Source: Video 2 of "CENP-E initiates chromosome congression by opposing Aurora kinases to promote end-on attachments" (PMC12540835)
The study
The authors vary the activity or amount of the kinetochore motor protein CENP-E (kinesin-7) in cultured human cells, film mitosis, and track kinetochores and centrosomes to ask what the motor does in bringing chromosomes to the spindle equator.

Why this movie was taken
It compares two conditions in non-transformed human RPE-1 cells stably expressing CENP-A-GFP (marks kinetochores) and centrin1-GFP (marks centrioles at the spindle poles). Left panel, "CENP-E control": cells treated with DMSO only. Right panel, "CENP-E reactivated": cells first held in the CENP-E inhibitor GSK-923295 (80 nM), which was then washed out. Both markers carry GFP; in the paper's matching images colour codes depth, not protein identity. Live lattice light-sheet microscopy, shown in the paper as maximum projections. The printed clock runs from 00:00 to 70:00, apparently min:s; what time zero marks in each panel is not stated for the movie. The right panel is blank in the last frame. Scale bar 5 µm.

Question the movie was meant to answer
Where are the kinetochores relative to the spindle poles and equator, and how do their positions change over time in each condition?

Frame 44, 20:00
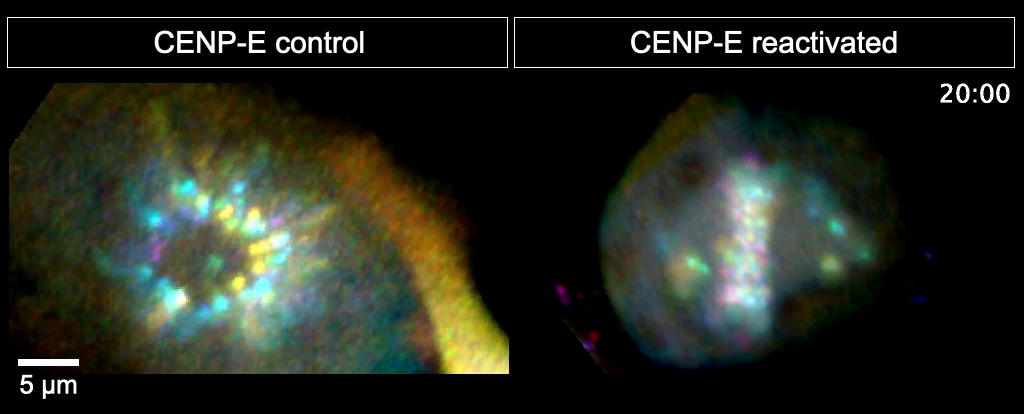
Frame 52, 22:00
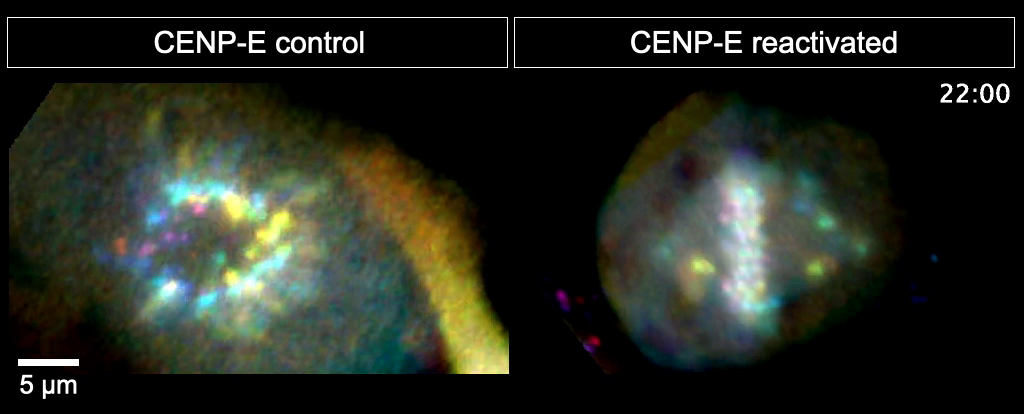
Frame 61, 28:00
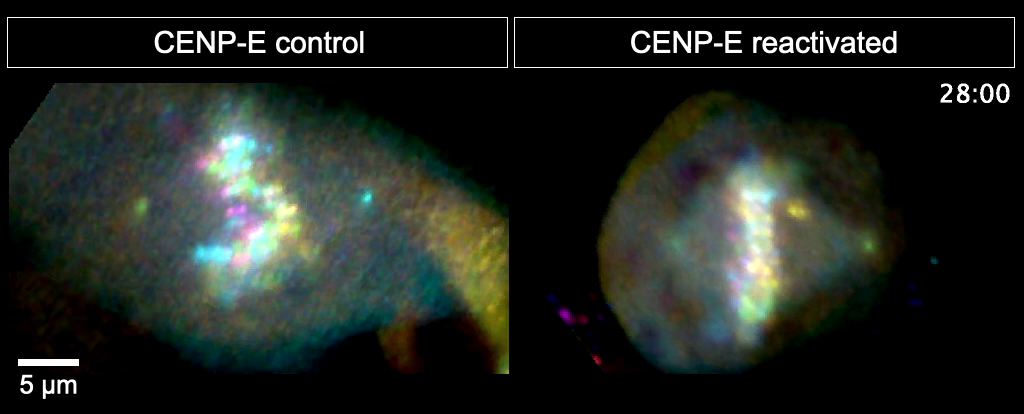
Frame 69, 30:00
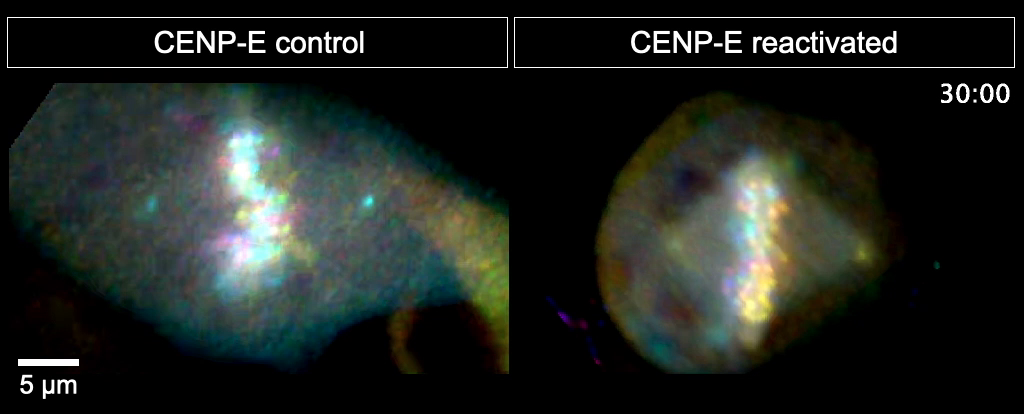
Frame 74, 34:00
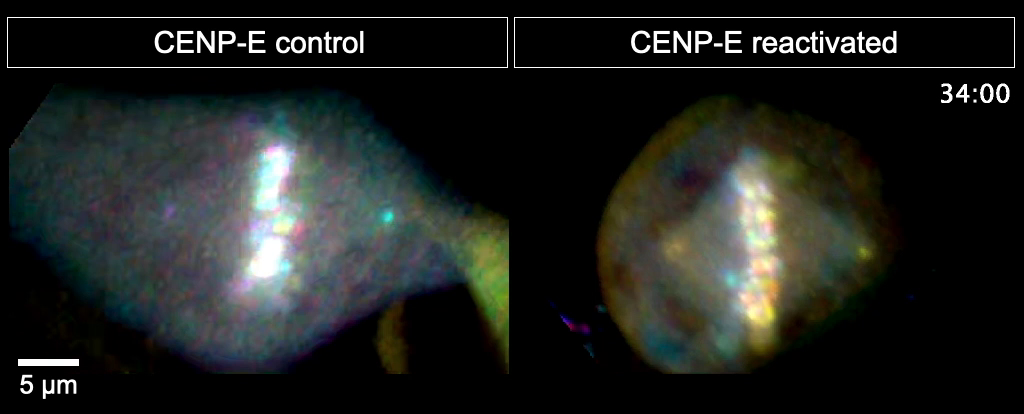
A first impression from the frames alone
The ring is still open when the poles already look fully separated, which a simple swinging spindle does not explain. Seen: at 24:00 the kinetochore ring is open and about as wide as it is tall, yet the two probable centrosomes already lie about 18 µm apart in projection. The ring becomes a band by 28:00 while that projected distance hardly changes. Geometry: a flat ring perpendicular to a straight pole axis appears open only if the axis points steeply toward the viewer. With 18 µm in projection, the true spindle would then be much longer than at metaphase. Inference: either the spindle is transiently very long and shortens, the ring is tilted relative to the pole axis, the kinetochores form a broad hollow belt with sparse near and far sides, or one spot is not a centrosome. Ring-to-band change would then include real chromosome rearrangement and not only rotation.

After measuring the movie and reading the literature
Spindle swings flat while chromosome ring stays open
In the one untreated human cell filmed, the spindle starts on end and swings flat, and at one time point the ring of chromosomes still looks open although the two poles already lie far apart; whether the ring lags the swing or the spindle is briefly overlong could not be settled.

The decisive test, fitting the ring plane and the 3D pole distance in calibrated stacks of several control cells, could not be run. What follows is 1 of 1 control cells.

Before a spindle aligns its chromosomes, these often form a ring. Seen from a pole it is open; from the side it is a band. The first reader noticed that the ring is still open when both poles already lie far apart. That is correct, clearly at one real time point. At 24:00 the poles are 20.7 µm apart in projection and stay within 20.0-21.3 µm to 36:00. Kinetochore spread along versus across the axis falls from 1.13 at 24:00 to 0.63-0.78 at 28:00 and 0.33-0.38 at 32:00. An empty-circle measure did not separate ring from band well.

The depth colours change the story. At 16:00 two spots of opposite depth, hue 0.08 and 0.93, lie almost superposed amid the kinetochores: the spindle is on end. The pole difference is 0.72 at 24:00, then 0.37, 0.16 and zero at 30:00. Constant projected distance hides a continuing swing, and the ring tips the same way. The right pole was not found at 18:00-22:00.

A normal-length spindle carrying a perpendicular ring is still not enough. Equal projection with more depth difference makes the pole distance longer at 24:00 than at 28:00: 23.1 against 21.2 µm for a 14 µm stack, 26.1 against 21.3 for 22 µm. There the axis is only 26-37 degrees up, and simulated perpendicular circular rings show the hole and aspect in 0-15% of draws at 25-35 degrees. This suggests, at even odds, that the ring lags. Against it: a hole alone is common at 35 degrees (11-65%), the ring slope explains little variance, a slope persists in one measure at 32:00 with level poles, and a 28 µm stack lets a perpendicular ring on a 29 µm spindle fit. That depth would make the nucleus about 15 µm tall and is too large for the thin plate at 36:00, but no depth scale is given.

A loosely similar state appears by eye in the CENP-E-inhibited cell of Video 3, not in the depleted cell.

The figures opened (Fig. 1, Supplementary Figs 1 and 3) and the text read do not report ring angle or spindle tilt. Rosettes and equatorial rings are known, as is centrosome placement on the shortest nuclear axis, so vertical start and swing are expected. Only the possible lag is left as new. Its cause is untested, and Magidson 2011 could not be opened.

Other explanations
Transiently much longer spindle with ring perpendicular throughout (about 25%): at depth 28 µm, 44 degrees, 28.9 µm long, ring normal 36-50 degrees, which fits. Against: it makes poles 24 µm apart in height at 16:00, the pre-breakdown nucleus about 15-17 µm tall (10-90% hue 0.54-0.60), and it exceeds the plate bound. Not excluded.
Thick hollow belt with sparse near and far sides (about 20%): 15% of draws at 35 degrees with thickness 1.6 radii; non-circular belts were not simulated.
Rigid swing of a normal-length spindle with a perpendicular ring (under 5%): the measured projection is already metaphase length while the ring is open.
One spot not a centrosome (about 3%): both are followed from 24:00 to 36:00 at near-constant separation, flanking the plate. There is no separate centriole colour.
Display artefact (about 5%): focus drift shifts both poles alike, not their difference. Non-linear hue would alter angles but not the order. The about 20 µm metaphase spindle looks long beside roughly 15 µm in Fig. 1c (by eye), so the panel scale may be off; ratios are unaffected, absolute lengths and depth-dependent angles are.

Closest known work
Nearest opened: PMC5832872 (Itoh 2018, passages), NEBD, prometaphase rosette, congression, equatorial ring, bi-orientation. Same: ring then plate. Left as new: only the possible angle between ring and a swinging pole axis, in one cell.
PMC10791920 (LINC complex, passages): RPE-1 centrosomes sit on the shortest nuclear axis at envelope permeabilization; cortical orientation follows later. Same: makes a vertical start and later swing expected in a flat nucleus. Differs: prophase centrosomes, no ring angle in passages read.
PMC3291198 (Magidson 2011): tried, not available; cited in PMC10791920 for ring-like chromosomes. It may already show this.
PMC9191203 (KiT, lattice light-sheet tracking) and PMC4949487 (focal adhesions, spindle tilt): abstracts only.

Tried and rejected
Depth from circular plates: 15-25 µm at metaphase, too scattered. Hue slope alone as proof of misalignment: the test depends on depth squared, belt thickness and mixed hues flatten it, and slope persists at 32:00. Largest empty circle as ring test: stays near 2 µm in the band, so weak. Strip width of the hole: unstable. Automatic right-pole hue at 16:00 caught a green neighbour; remeasured by hand-set position. Right pole not found at 18:00-22:00, so the swing is not continuous in the record. Searches gave no direct match.

